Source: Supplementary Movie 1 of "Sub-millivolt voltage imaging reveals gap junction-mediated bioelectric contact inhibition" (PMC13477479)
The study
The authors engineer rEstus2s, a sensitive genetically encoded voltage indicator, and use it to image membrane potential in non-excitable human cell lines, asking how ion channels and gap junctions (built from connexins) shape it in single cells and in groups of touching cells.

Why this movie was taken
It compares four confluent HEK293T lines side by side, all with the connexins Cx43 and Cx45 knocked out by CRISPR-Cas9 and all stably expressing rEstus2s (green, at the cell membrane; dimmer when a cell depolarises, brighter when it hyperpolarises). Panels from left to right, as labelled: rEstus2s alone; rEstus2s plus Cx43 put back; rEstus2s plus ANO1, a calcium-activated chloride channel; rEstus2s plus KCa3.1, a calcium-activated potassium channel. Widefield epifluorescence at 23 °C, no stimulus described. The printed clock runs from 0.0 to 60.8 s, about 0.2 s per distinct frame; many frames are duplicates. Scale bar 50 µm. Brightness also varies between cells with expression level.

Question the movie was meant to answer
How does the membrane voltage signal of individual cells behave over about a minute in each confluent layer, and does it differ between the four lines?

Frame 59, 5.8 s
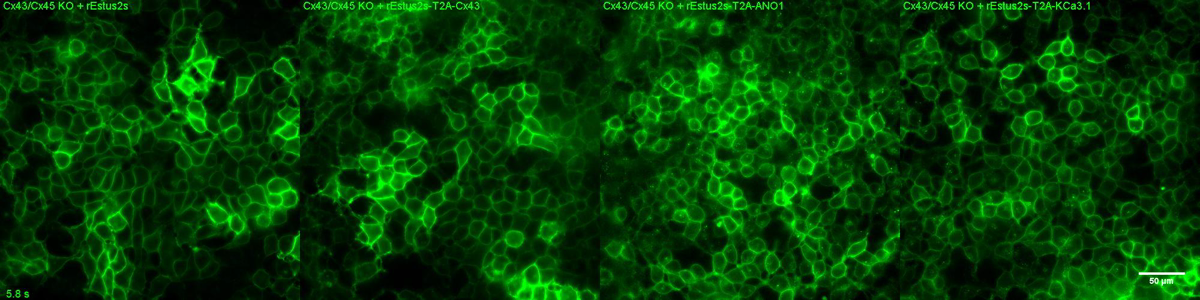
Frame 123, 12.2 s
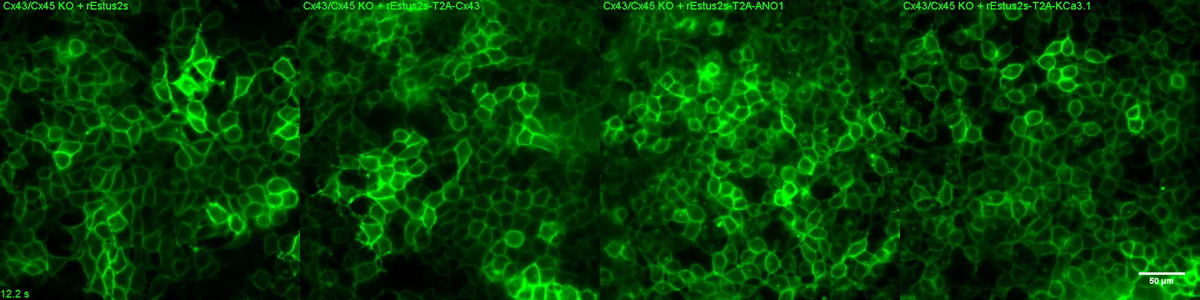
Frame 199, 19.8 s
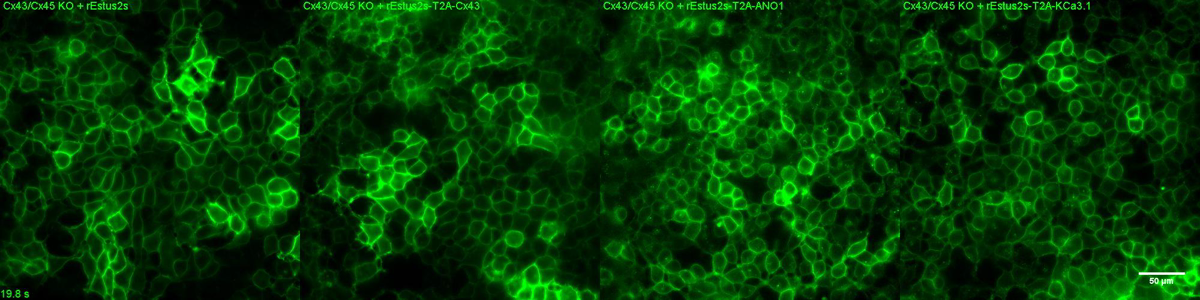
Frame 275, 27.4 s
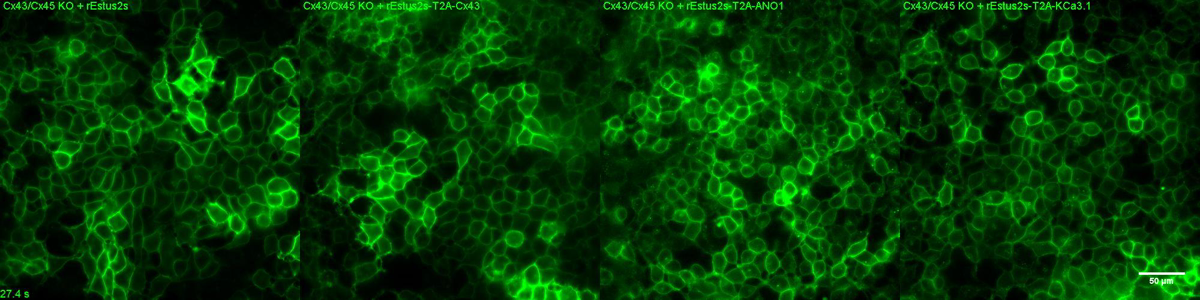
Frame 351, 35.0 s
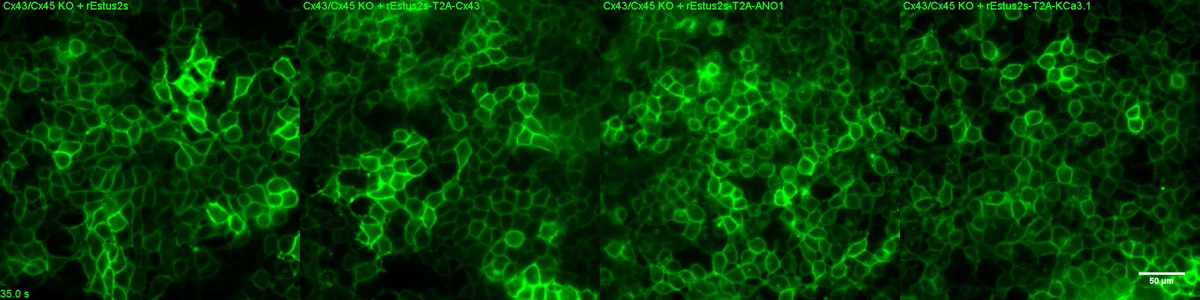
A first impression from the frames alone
A few touching KCa3.1 cells hyperpolarise almost in step despite the Cx43/Cx45 knockout, and one pair does so again about half a minute later. Seen: one touching pair brightens together by about 40% and holds. A second pair pulses almost in step in two well separated episodes, while most other contacts stay out of step. Established: removing Cx43 and Cx45 should remove most HEK293T gap junction coupling. Inference: recurrence in the same pair argues against chance and suggests a lasting link. Candidates are a midbody or cytoplasmic bridge between sister cells, a tunnelling process, another connexin, a private shared calcium signal, or one cell misread as two. If real, division history would create small electrical units inside an uncoupled sheet.

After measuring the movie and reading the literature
A few connexin-knockout cell pairs still share voltage
In a sheet of human cells lacking their two main gap-junction proteins, most neighbours change voltage independently, but at least four pairs in one panel rise and fall together; what joins them was not tested.

What joins these cells could not be tested: the movies carry no lineage, midbody, nuclear or dye marker and no gap-junction blocker. What can be shown is the synchrony itself.

Removing Cx43 and Cx45 should leave a HEK293T sheet of electrically separate cells, and in the KCa3.1 panel it mostly does. The first reader noticed two exceptions, and both are real; I count four firm pairs in this one field. A round cell at (175,108) and the cell at (192,128) step up by 43% and 36%, with half-rise at 2.36 and 2.37 s, inside one 0.2 s frame. They lack a broad shared border, and the cell between them neither joins the step nor passes on its own later event. This rests mainly on one step. The pair in the low row is stronger evidence: several shared peaks from 4 to 24 s and another at 45 s, r 0.95 on non-shared membrane with no lag, while other tested neighbours stay at 0.27 or less. Across the panel, 9 of 166 touching pairs exceed r 0.6, against 7 of 298 near non-touching pairs and 1 of 3,620 at 30-100 px. An earlier analysis without haze removal showed no excess for touching pairs, so the case rests on the individual pairs, whose correlation maps fill both outlines.

A private low-resistance link is the likely cause (inference). Cytoplasmic continuity between sister cells is my leading guess, but only narrowly. The skipped cell favours it in 1 of 4 pairs. The other three abut broadly, where a residual connexin would serve as well. The neck beside the round cell overlaps the middle cell's membrane, so no bridge is resolved, and brightness matching is only weakly in favour. One pair may be a cell still dividing.

The plain knockout and ANO1 panels hold similar unverified candidates (3 of 83 and 5 of 204 touching). Wild-type and Cx43-rescue sheets had no active cells to test.

The source paper already plots the phenomenon: in Fig 4d about seven of 35 double-knockout pairs reach r2 of 0.85 or more, while the text says 'strongly reduced' and the reviewer reply says 'abolished'. The passages read do not explain the split. Connexin-free tubes left by division conduct about 5 nS in laryngeal carcinoma cells, and open tubes conduct in HeLa. This is therefore a new case of a known kind. What remains new is recurrent pair-only units, one skipping a cell. Lineage imaging, midbody staining, dextran transfer and a junction blocker would decide the cause.

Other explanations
1. Residual junctions: another connexin, or cells with incomplete knockout (about 35%). For: 3 of 4 firm pairs abut broadly; authors say the two connexins account for 'most' coupling; the Cx45 knockout lane looks faint rather than blank to me. Against: other tested contacts of the same cells are not coupled; pair 1 skips a cell. A junction on a thin process could still explain pair 1.
2. One dividing or binucleate cell read as two (about 15%). For: the figure of eight at (233,112)/(235,124) could be unfinished cytokinesis. Against: pair 1 is two separate outlines.
3. Shared local calcium without an electrical link (about 5%). Calcium was not imaged here. Against: zero lag and matched waveforms; the paper finds weak Ca2+ synchrony even in coupled wild-type cells.
4. Bleed, focus or drift (about 4%). Against: non-shared membrane, full amplitude in both outlines.
5. Chance (about 1% for the set). Pair 1's one step could be chance alone (0.86 large steps per segment per minute); pair 2 and the nulls argue against it for the set.

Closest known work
Nearest: PMC13477479 (source, opened): Fig 4d already plots the minority of strongly correlated double-knockout pairs.
PMC4063716 (opened): division-formed tubes in laryngeal carcinoma cells, typically open-ended without gap junctions, 5.3 nS. Same proposed mechanism; other cells, much longer tubes, patch clamp.
PMC4710989 (opened): HeLa wild-type tubes without connexin junctions, 6.0 nS when open; about 76% closed.
PMC11132041 (opened): same correlation method; connected HEK cells r2 0.90, MCF-7 weak or none; names tunnelling nanotubes as a possible route.
PMC9652252 (opened): synchronous voltage events in subsets of MDA-MB-231 cells, mechanism unresolved.
PMC8843819 (abstract only): GFP exchange between sister blastomeres.
Left as new: recurrent pair-only voltage units seen in a KCa3.1 double-knockout sheet, and one pair (1 of 4) skipping an uncoupled cell between them. The mechanism is not shown.

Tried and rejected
Almond cell plus curved process at (115,70) as pair 1: not synchronous. First all-pairs analysis without haze removal came out against the claim: touching pairs scored no higher than near non-touching ones (r>0.5 in 13.4% vs 17.3% of active pairs); I attribute this to haze and over-segmentation and replaced it with a check, whose haze removal biases near pairs negative (median -0.22). A stricter activity cut gave 3 of 9 touching above 0.6 and 0 of 596 non-touching. The step map does not resolve a bridge. (117,206)/(104,209), r 0.75, may be bleed or partial coupling. (52,109)/(54,119) had unequal amplitudes, r 0.71. (171,159)/(164,174) is one cell's process over another.

